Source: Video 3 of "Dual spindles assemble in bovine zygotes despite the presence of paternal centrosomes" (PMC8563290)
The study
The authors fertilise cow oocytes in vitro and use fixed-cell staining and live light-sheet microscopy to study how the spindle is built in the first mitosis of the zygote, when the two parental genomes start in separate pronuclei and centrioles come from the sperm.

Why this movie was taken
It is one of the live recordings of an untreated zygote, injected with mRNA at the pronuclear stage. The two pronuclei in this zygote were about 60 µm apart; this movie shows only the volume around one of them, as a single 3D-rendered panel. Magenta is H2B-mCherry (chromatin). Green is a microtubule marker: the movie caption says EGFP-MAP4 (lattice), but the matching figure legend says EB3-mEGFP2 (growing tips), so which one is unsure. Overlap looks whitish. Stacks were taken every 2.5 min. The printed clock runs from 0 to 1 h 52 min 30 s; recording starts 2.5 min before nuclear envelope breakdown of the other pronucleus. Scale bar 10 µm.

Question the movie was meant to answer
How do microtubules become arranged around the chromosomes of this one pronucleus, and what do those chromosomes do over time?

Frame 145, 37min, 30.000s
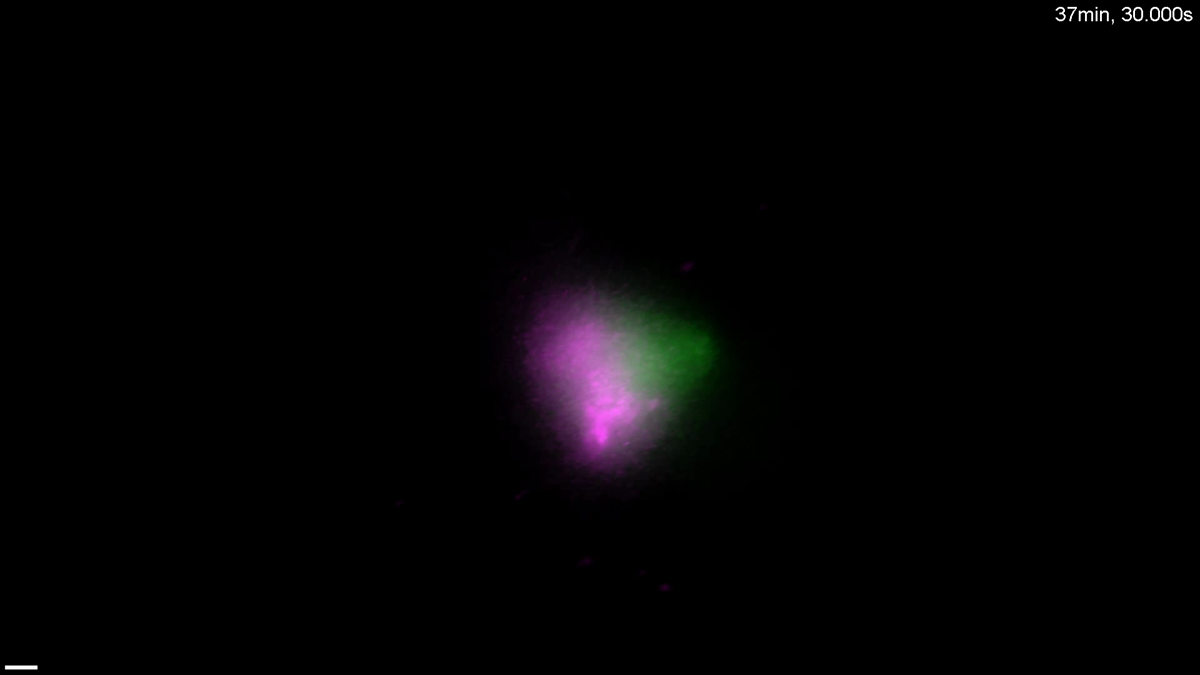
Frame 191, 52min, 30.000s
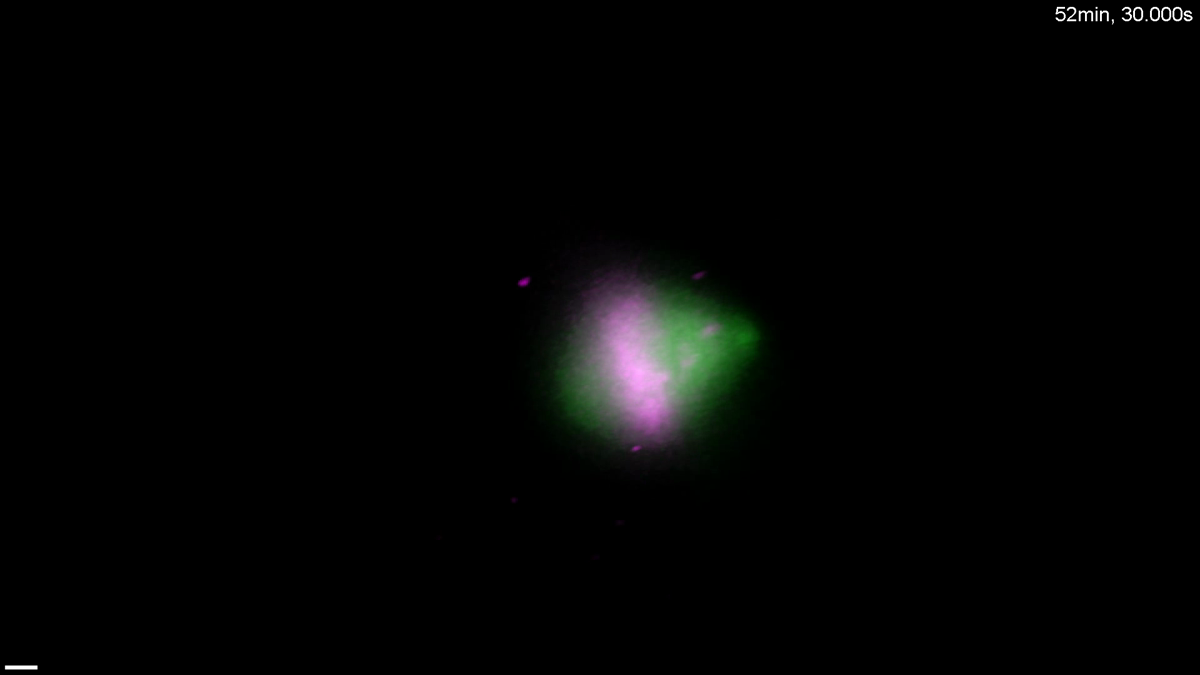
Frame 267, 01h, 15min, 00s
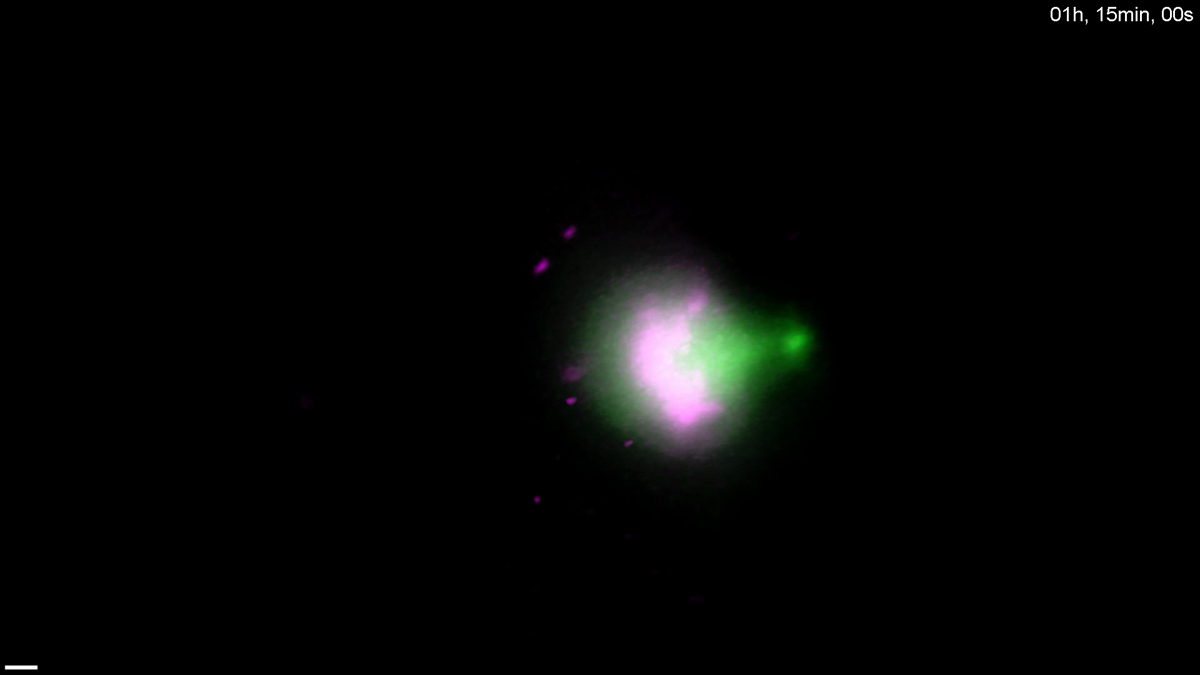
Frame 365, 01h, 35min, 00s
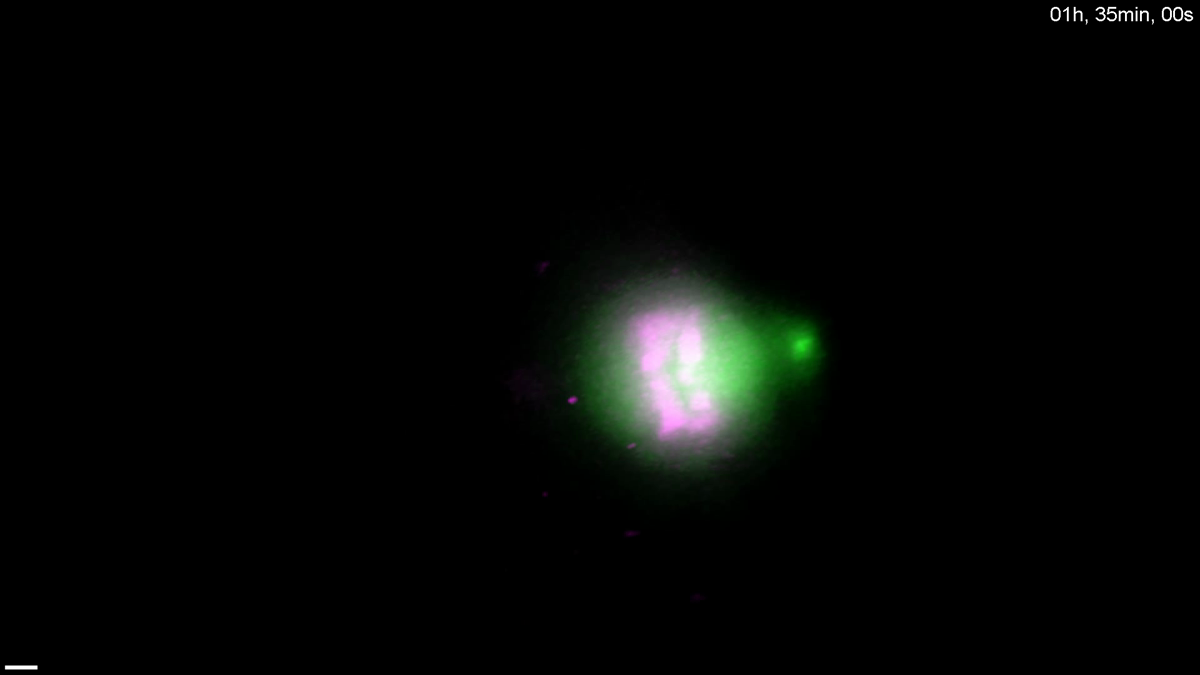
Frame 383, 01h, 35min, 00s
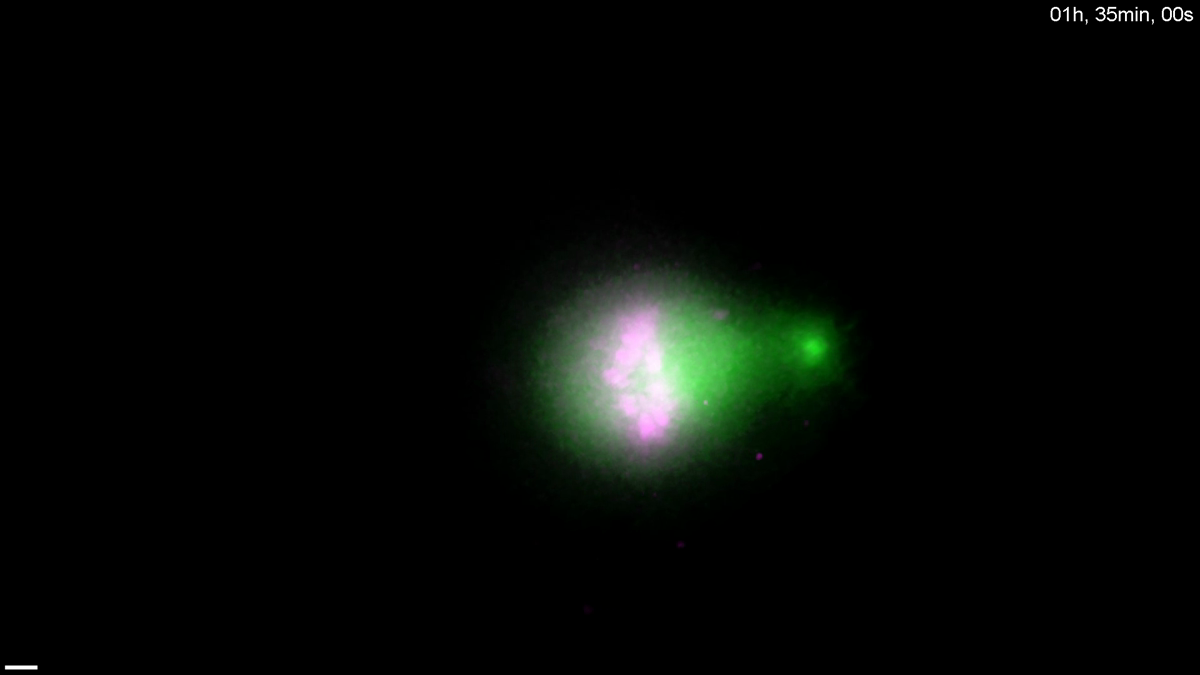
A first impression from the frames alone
The two genomes enter mitosis about 15 min apart but begin anaphase together. Seen: the microtubule marker floods this pronucleus between 17.5 and 20 min, and the plate opens between about 1 h 40 and 1 h 42.5 min. From the background, the other envelope broke down at 2.5 min; from the companion recording noted earlier, its chromatids are already parted at 1 h 42.5 min. Inference: envelope breakdown is timed locally in one cytoplasm, while a shared signal, probably APC/C activation released by the slower genome, times exit. The late pronucleus gets about 15 min less for spindle assembly, so it may be the more error-prone one.

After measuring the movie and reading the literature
Two genomes start mitosis apart, split chromosomes together
In one cow zygote (1 of 1 that could be tested) whose two parental nuclei lay about 60 µm apart, one nucleus opened some 12-15 minutes after the other, yet both chromosome sets began to split within about one 2.5-minute frame of each other; why is untested.

What is missing comes first. There is one testable zygote (1 of 1), no envelope, cyclin or APC/C reporter and no checkpoint inhibition. The cause is therefore untested, and a fixed zygote in the same paper, with one genome in prometaphase and the other in telophase, speaks against a general rule.

The timing itself holds. Before breakdown the microtubule marker is kept out of the pronucleus. In the lagging pronucleus it stays out until 15 min, begins to enter at 17.5 and has flooded in by 20. The whole-zygote recording shows the same in a fixed box while two patches of cytoplasm stay nearly flat. The leading pronucleus, which the authors place at 2.5 min, first rises at 5 min. The lag is 12.5 min like for like, about 15 against the stated breakdown, and about 9 if a fixed level is used on the separately scaled crops. Compaction is delayed by about 15 min. As a control, both pronuclei of a stated synchronous zygote fill by 2.5-5 min.

At exit, the leading plate widens at 100 min and is two masses at 102.5; the lagging plate begins to widen at 102.5. Main loss of marker starts in both between 102.5 and 105 min in the two crops, although the saturated whole-zygote render does not confirm this. Onset differs by 0-2.5 min. Two clear masses appear about 7.5 min later in the deeper, blurred spindle.

Local entry with shared exit is the simplest reading, and it is expected: fused mammalian cells with two spindles enter anaphase together. Whether the slower genome holds the brake or a timer fires cannot be told. Mouse zygotes take about 96 min because APC/C activation is late, close to 97.5 here. The idea that the late genome is more error-prone has no support in this movie; it still had about 80 min.

The nearest known work, live bovine zygotes with pronuclei breaking down 20 min apart, already proposes too little time, and shows a late spindle that never entered anaphase. The source paper displays this zygote's timing in Fig. 3C and S4E but quotes delays of 2.5-7.5 min, which this zygote exceeds. I found no comment on the joint anaphase in the passages read. Fig. 4 was not opened. What is new is a measured pair of lags in one zygote: real, but a case of a known kind.

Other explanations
1. Cytoplasmic timer rather than release by the slower genome (about 40%, a form of shared exit). FOR: mouse zygotes take a median of about 96 min from breakdown to anaphase because APC/C activation is late; reversine shortens it to 87 and Plk1 to a shorter time (PMC5575289). PN1 here took about 97.5 min (another species; may be coincidence). AGAINST: no sensor.
2. Chance coincidence of two independent clocks (about 30%). FOR: one zygote; fixed pairs out of step in Fig. S1B. AGAINST: onset within one frame.
3. Late entry is an artefact of depth or contrast (under 5%). AGAINST: PN2 core is at or below cytoplasm until 15 min and rises in 5 min while cytoplasm is flat; compaction is late too.
4. Apparent synchrony from blur and 2.5-min sampling. A one- or two-frame lag cannot be excluded; by the two-mass criterion up to 7.5 min. An exit lag equal to the entry lag is not seen.
5. Mismatched clocks between crops (under 3%). AGAINST: Video 5 shows both in one volume at one clock.

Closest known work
Nearest: PMC9528162 (passages opened), live bovine zygotes. One pronucleus broke down 20 min after another, with too little time to align already proposed as the cause of micronuclei; in another zygote spindles formed 50 min apart and the late one never entered anaphase. Same: species, asynchronous breakdown, the 'short of time' idea. Differs: both are described as three-pronucleus zygotes, 10-min sampling, no measured joint anaphase of two distant spindles; the 50-min case contradicts obligatory joint exit.
PMC6602339 (passages opened): states that in fused mammalian cells both spindles enter anaphase synchronously (Heasley et al. 2017, not opened), whereas most binucleate yeast are asynchronous. Differs: cell type, no pronuclei.
PMC5575289 (passages opened): mouse first mitosis length set by delayed APC/C activation. Differs: two spindles are not compared in the passages read.
PMC8563290: source, opened.
Rieder et al. 1997 on two spindles in fused cells is recalled from memory only; the title search did not return it.
Left as new: only the measured entry and exit lags in one two-pronucleus zygote.

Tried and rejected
Whole-frame green as an entry marker: mixes aster and nucleus, replaced by chromatin-outline and fixed-box means. PN1 green in Video 5 saturates, so its fall was read from Video 4; Video 5 does not confirm the coincidence. PN2 outline area is disturbed by a magenta gain jump at 15 min. Video 4 profile centroids jump between the two masses from 105 min, so only values to 102.5 were used for onset. Videos 1 and 2 as repeats of joint exit: rejected, merged spindles. Error rate of the two genomes: PN2 too blurred.

